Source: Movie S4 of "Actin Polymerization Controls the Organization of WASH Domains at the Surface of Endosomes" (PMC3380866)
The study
The authors use quantitative image analysis, drugs and siRNA in cultured 3T3 cells to ask what actin polymerization does for WASH, a protein that activates the Arp2/3 complex and so branched actin assembly on endosomes.

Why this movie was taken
To view WASH and endosomes live when actin is depolymerized. The cells are 3T3 stably expressing GFP-WASH (green), loaded with fluorescent transferrin (red), which labels sorting and recycling endosomes. They were treated with nocodazole (10 µM; depolymerizes microtubules and scatters endosomes) and latrunculin A (prevents actin polymerization; the frame label says 1 µM, the methods it refers to say 0.2 µM). Spinning disk confocal; single merged panel with a magnified inset of the boxed region; each frame projects 2 planes 0.3 µm apart. One image per second, printed clock 0 to 60 s. Scale bar 10 µm (1 µm in inset). There is no untreated control in this movie.

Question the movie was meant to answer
Under these drugs, what do the transferrin-labelled endosomes look like, how is GFP-WASH distributed relative to them, and how do both behave over one minute?

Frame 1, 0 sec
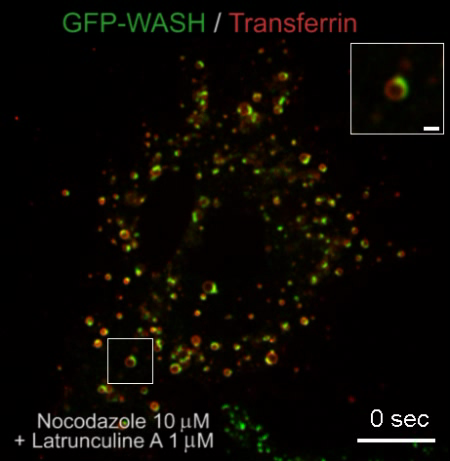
Sorting and recycling endosomes receive transferrin still bound to its receptor and return both to the cell surface through tubules and small carriers. On their membrane, WASH, working within a multiprotein complex, activates Arp2/3, which nucleates branched actin. In other work this actin helps organise membrane domains and detach carriers, while microtubule motors pull on the endosomes and move them. Here nocodazole removes the tracks and latrunculin A sequesters actin monomers, so the movie asks where WASH goes, and how endosomes behave, once its product can no longer form.

The cell is already in the drugged state. Its endosomes are dispersed through the cytoplasm, as expected without microtubules, around two signal-poor areas with a strand of endosomes between them: two nuclei, one lobed nucleus, or overlapping cells. Many endosomes are round vesicles about 1 to 1.7 µm from rim to rim, with transferrin lining the membrane around a dark lumen, as receptor-bound cargo should. WASH remains on these membranes but unevenly: on the boxed endosome, and on many others, it gathers into one cap or crescent while transferrin continues around the rim. This suggests WASH domains have merged or grown. This movie has no control, but in the study's nocodazole-only recording WASH sits as compact spots on much smaller transferrin bodies, so scattering alone probably does not make the caps. A neighbouring cell shows WASH puncta with little transferrin, perhaps from poor loading.

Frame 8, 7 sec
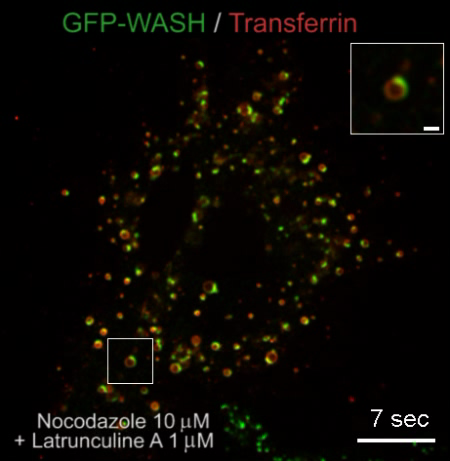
The endosomes are held almost in place. Over seven seconds the typical shift is only about 0.1 µm, with no directed run that I can follow, as expected without microtubule tracks or newly assembled actin to push them. This residual jiggling probably reflects thermal motion in a crowded cytoplasm.

WASH stays concentrated in its domains. The boxed endosome retains its cap on the same side, and the large one beside the nucleus keeps a compact WASH patch on one flank. A freely turning micrometre-sized sphere in water would reorient within seconds, so these endosomes are probably restrained by crowding or contacts. Freely diffusing WASH might also begin to spread around the membrane in this time, so it is probably held in a cohesive domain. Rapid exchange with the cytosol could look the same, but in this study's photobleaching example a domain recovered only to about a fifth of its signal in three minutes when latrunculin was added to nocodazole, so fast exchange is unlikely. A large endosome below the nucleus carries a crescent and a smaller separate patch that do not merge, so a single cap is not universal.

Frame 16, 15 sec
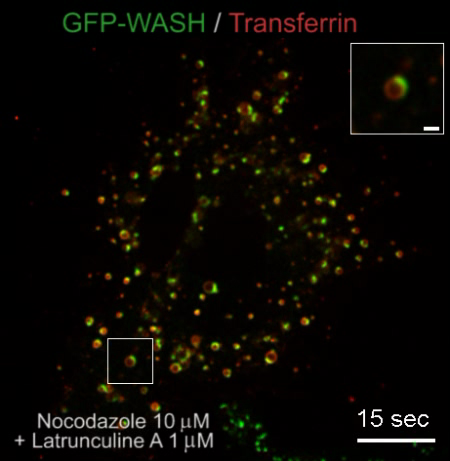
The endosomes still do not travel, but at least one now turns on the spot. A small endosome touching distance from the large one beside the nucleus swings its WASH pole through about a quarter turn in eight seconds, while its centre moves only about 0.1 µm. Its transferrin-rich side shifts to the opposite flank, so the whole vesicle is probably rolling, though WASH sliding around the membrane could look similar at this size. This is far slower than free turning in water, yet it shows that rotation is not blocked everywhere.

Elsewhere the typical shift is again below 0.1 µm and the largest near 0.4 µm. The boxed endosome retains its cap, and the large endosome below the nucleus still has its crescent and separate small patch, so 15 seconds has not been enough for these to merge or disperse. This favours stable domains over freely mixing WASH.

In the crowded group near the boxed endosome, WASH spots and an arc remain arranged around a rim, as they were at the start; this could be a ring of neighbours or one larger endosome with several domains. I see no transferrin tubule extending, carrier detaching or fusion, though small ones could escape detection.

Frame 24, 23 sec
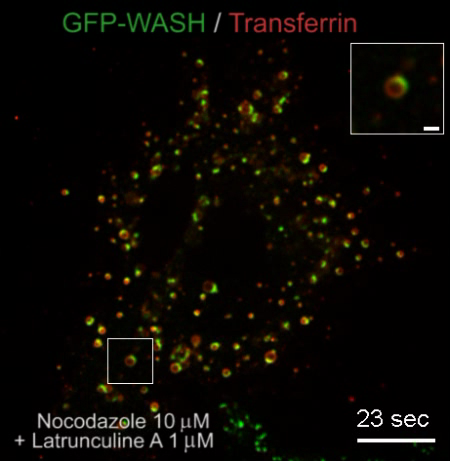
The endosomes remain in place while some keep reorienting. The small companion beside the large perinuclear endosome turns further, so its WASH pole now lies nearly opposite where it began. In the crowded group near the box, one endosome that started with WASH around more than half its rim now carries it on about a third, on the flank toward its neighbour. Tilting through the thin optical section could cause this, as could WASH gathering into a tighter domain; the total WASH signal barely changes.

On the large endosome below the nucleus, the crescent has shifted by nearly 30° since 0 s and the small patch by a similar amount in the opposite sense, so the two now sit across from each other. A rigid turn in the plane of view would carry both the same way. Tilt of the vesicle, or two domains sliding independently, fits better. Individual membrane proteins diffusing at typical rates could mix around a vesicle this size within seconds to tens of seconds, so two persisting domains point to cohesive patches. Keeping them evidently does not require ongoing actin assembly.

The boxed endosome's cap looks slightly thinner in this frame but stays on the same side. Larger endosomes stay round, without visible long tubules. In other work, loss of WASH gives exaggerated tubules, enlarged round endosomes, or both (PMC8047104); here the loss of microtubules probably removes the force that would draw tubules out.

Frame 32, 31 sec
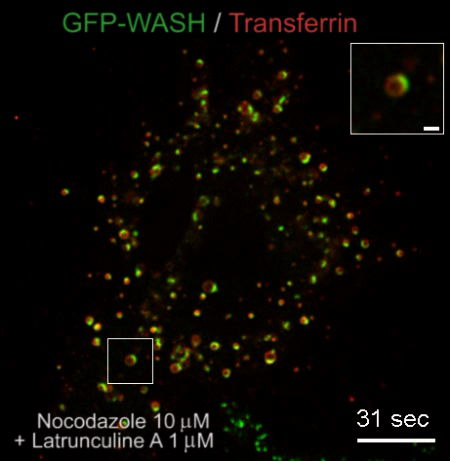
The arrested state continues past the half-minute, with one clear exception. A small endosome near the cell edge, outside the box, moves about 0.6 µm toward its neighbours, while the adjacent one shifts about 0.2 µm. It had already crept some 0.4 µm the same way before about 21 seconds, so this is a slow drift that has sped up to roughly 0.1 µm per second. That is well below the usual speed of motor-driven runs, and a free vesicle of that size in water would wander several micrometres in eight seconds. It is probably escaping local confinement, or being pulled by a contact, rather than running on a track. The unequal shifts argue against movement of the whole cell. Its WASH pole also ends on nearly the opposite side from where it began, so it has probably rolled as it moved.

The boxed endosome's WASH cap is again brighter on the same flank; the thinning had reversed within a second or two, so it was a small tilt, focus or image fluctuation, not loss of WASH. On the large endosome below the nucleus the crescent and patch remain separate and opposite. In the crowded group, the WASH spots around the rim persist. I see no clear fusion or carrier release.

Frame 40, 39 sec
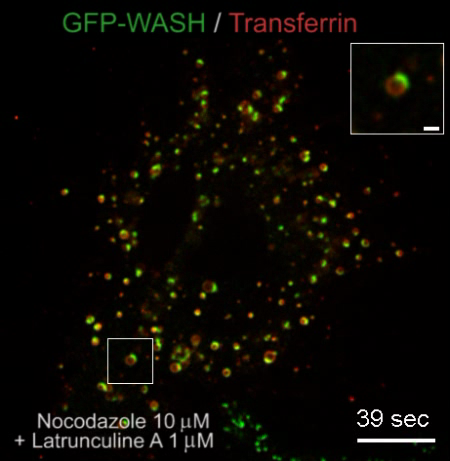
The endosomes stay arrested, but several rock in place, with WASH moving as part of the membrane pattern. The boxed endosome's cap ends about 20° further round the rim, still compact. On the large endosome below the nucleus, the crescent and the smaller patch now shift around the rim in the same sense, by roughly 20–30°, and stay nearly opposite. This fits partial rotation of the whole vesicle better than WASH spreading through the membrane, though a tilt through the thin optical section could contribute. Crowding or contacts therefore probably restrain rotation without locking it.

On another endosome, toward the cell's far side from the box, WASH now shows two adjoining maxima about 0.7 µm apart where a single crescent with a weaker end stood before. The weaker end was already there, so a turn bringing it to the rim explains this more simply than a domain splitting.

The edge endosome that had been drifting has stopped. Elsewhere, a small endosome below a large one bearing two WASH patches drifts about 0.4 µm and now lies about 0.9 µm from a small transferrin-rich body, still separate from it. I see no clear fusion, tubule or carrier release.

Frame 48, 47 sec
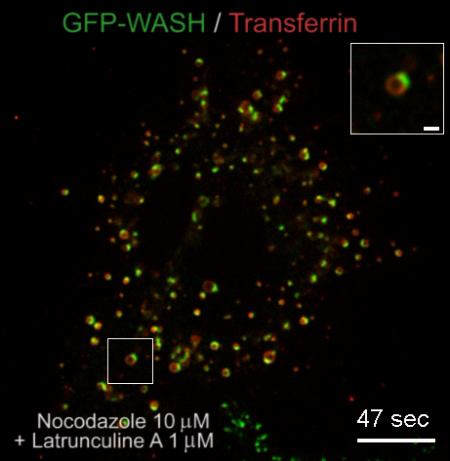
Two endosomal bodies join in this interval, the clearest contact in the movie so far. The small endosome that was drifting toward a transferrin-rich body lay about 0.8 µm from it, with a dim gap between, until about 45 seconds. One second later the gap is gone and the pair forms a single elongated body, with WASH concentrated at one end. This may be docking or fusion; at this resolution two touching vesicles would look the same, and no content mixing is reported. The approach was slow, so a chance encounter of confined vesicles is more likely than transport.

The other endosomes remain arrested, with a typical shift below 0.1 µm. The boxed endosome's cap stays compact on the same flank, while the large endosome below the nucleus keeps its crescent and opposing patch. The endosome whose WASH had resolved into two adjoining maxima, toward the cell's far side from the box, still shows both, joined by a weaker bridge along the rim.

After 47 seconds, WASH moving independently around the membrane would probably have blurred these patterns, so cohesive domains are the better explanation. In this study's photobleaching example there was little recovery under these two drugs, which argues against continual replacement. Because actin is not labelled, a few latrunculin-resistant filaments holding the domains cannot be excluded.

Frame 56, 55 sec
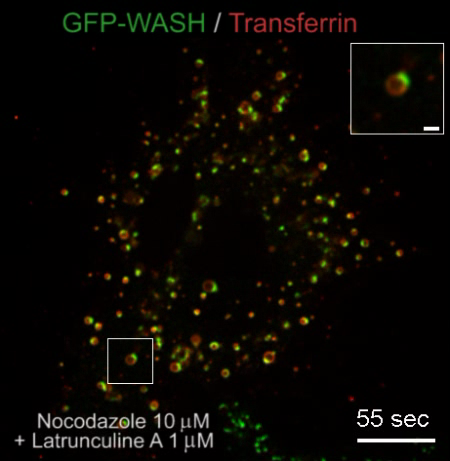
The joined pair stays together as one elongated body, still with more WASH at one end, so the contact was not a fleeting overlap. Whether the membranes fused or only docked remains open.

Elsewhere the endosomes stay arrested, with a typical shift below 0.1 µm, and their WASH domains have lasted nearly a minute without dispersing or visibly pinching off. The boxed endosome keeps its cap on the same flank. On the large endosome below the nucleus, crescent and patch remain roughly opposite. On the large endosome just above the joined pair, which has carried two WASH patches on opposite flanks from the start, one patch has lengthened along the rim toward the other, but a gap remains. Reorientation would show more of a patch already present; gradual movement toward merging is also possible.

The slow step may mostly have happened before recording. If WASH domains behave like cohesive membrane patches, small ones that collide would fuse to shorten their boundary, eventually leaving one cap. Other work concludes that branched actin opposes this (PMC8047104), and in this study's recordings of artificially enlarged endosomes given latrunculin, separate domains merge over several minutes. On that timescale, two patches staying apart for one minute is unsurprising. Here no completed coalescence is visible.

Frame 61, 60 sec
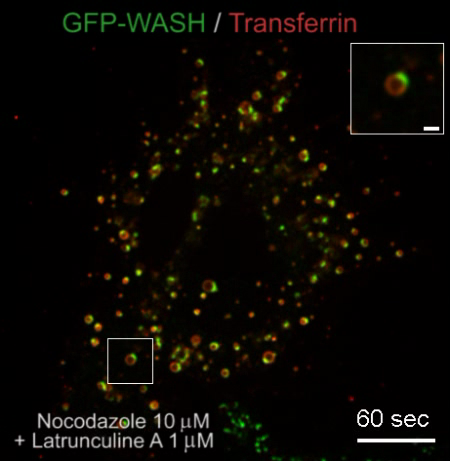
The system ends the minute much as it began: dispersed, mostly round endosomes that jiggle and turn but rarely travel, with WASH still concentrated in part of their transferrin-lined membrane. In these last five seconds the typical shift is about 0.05 µm, and over the whole minute about 0.2 µm. The boxed endosome keeps its cap on the same flank, the large one below the nucleus keeps its crescent and opposing patch, and the joined pair remains one elongated body.

The caps face different ways on different endosomes, even near neighbours. That argues against a simple offset between the WASH and transferrin images, and against one cell-wide cue, so each endosome probably organises its own WASH domain. The small companion beside the perinuclear endosome, whose WASH pole has turned to the opposite side since the start, shows that a cap's direction is not fixed by the cell.

Ongoing actin assembly therefore seems unnecessary for WASH to stay on the membrane or remain clustered there. Actin may instead limit how large the domains grow and help WASH leave: in this study's photobleaching example the signal recovered far more with nocodazole alone than with latrunculin added, which suggests that WASH here is a slowly exchanging, trapped pool. Nocodazole prevents attributing the arrest to latrunculin alone.

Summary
Transferrin receptor passes through sorting and recycling endosomes, where WASH activates Arp2/3 to build branched actin that, in other work, shapes domains and helps carriers detach. Here nocodazole removes microtubule tracks and latrunculin blocks actin assembly. At 0 s the endosomes are already scattered and mostly round, many about 1 to 1.7 µm from rim to rim, with transferrin lining the rim and WASH often concentrated in a cap or crescent.

Travel is nearly absent: the typical endosome ends the minute about 0.2 µm from its start, and the boxed one about 0.3 µm, with its cap on the same flank. Turning is more common. A small endosome beside the large perinuclear one swings its WASH pole to the opposite side by about 30 s, mostly between 7 and 23 s. A large endosome below the nucleus keeps a crescent and a separate patch throughout; they shift in opposite senses at first, then together after 31 s. One edge endosome drifts slowly, then moves about 1 µm between 21 and 33 s and stops. At about 46 s a small endosome joins a transferrin-rich body and the pair stays together. WASH therefore stays clustered on membranes without ongoing actin assembly.

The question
Under these drugs, transferrin-labelled endosomes are dispersed, round and often ring-like. GFP-WASH occupies part of the same membrane, commonly one cap, sometimes several patches. Over a minute the endosomes jiggle and some turn in place, and WASH neither disperses nor visibly detaches. A few domains lengthen or tighten along the rim, which tilt could explain, and no two clearly separate domains complete a merger.

The movie answers this descriptive question clearly: the 0 s frame shows the distribution, and the boxed endosome at 0, 15, 31, 47 and 60 s shows persistence. Alone it only partly addresses what actin does, since it has no untreated or nocodazole-only cell. The study's other movies help: with nocodazole alone WASH forms compact spots on small bodies and recovers after bleaching; with latrunculin added it hardly recovers; and on artificially enlarged endosomes latrunculin lets separate domains merge over minutes. Most coalescence here would then have preceded recording.

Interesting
1. Two WASH domains coexist on one large endosome for 60 s. They may be anchored, repel merging or meet too rarely to fuse. The persistence is fairly certain, the cause unknown. Their opposite shifts before 31 s suggest tilt or independent sliding, and their joint shift afterwards suggests rotation. Fast three-dimensional imaging during drug addition and washout would separate these and show whether domains merge or split.

2. Endosomes that barely travel can still turn: one small vesicle's WASH pole reverses in about 30 s while its centre stays within about 0.2 µm. It may roll in a loose cytoplasmic cage or pivot on a contact with its larger neighbour, or WASH may slide over the membrane. The reversal is clear, the mechanism is not. Tracking a second fixed mark on the same membrane, with and without ATP depletion, would tell rolling from sliding and passive from active motion.

3. A small endosome and a transferrin-rich body become one elongated body at about 46 s and remain so. Docking or fusion could explain it; the contact is clear, the fusion uncertain. A content-mixing assay would distinguish them.

4. The neighbouring cell has WASH puncta but little transferrin. Poor loading, low receptor levels or WASH on another compartment could explain this; I am unsure which. Staining for transferrin receptor, EEA1 and late-endosome markers would distinguish them.

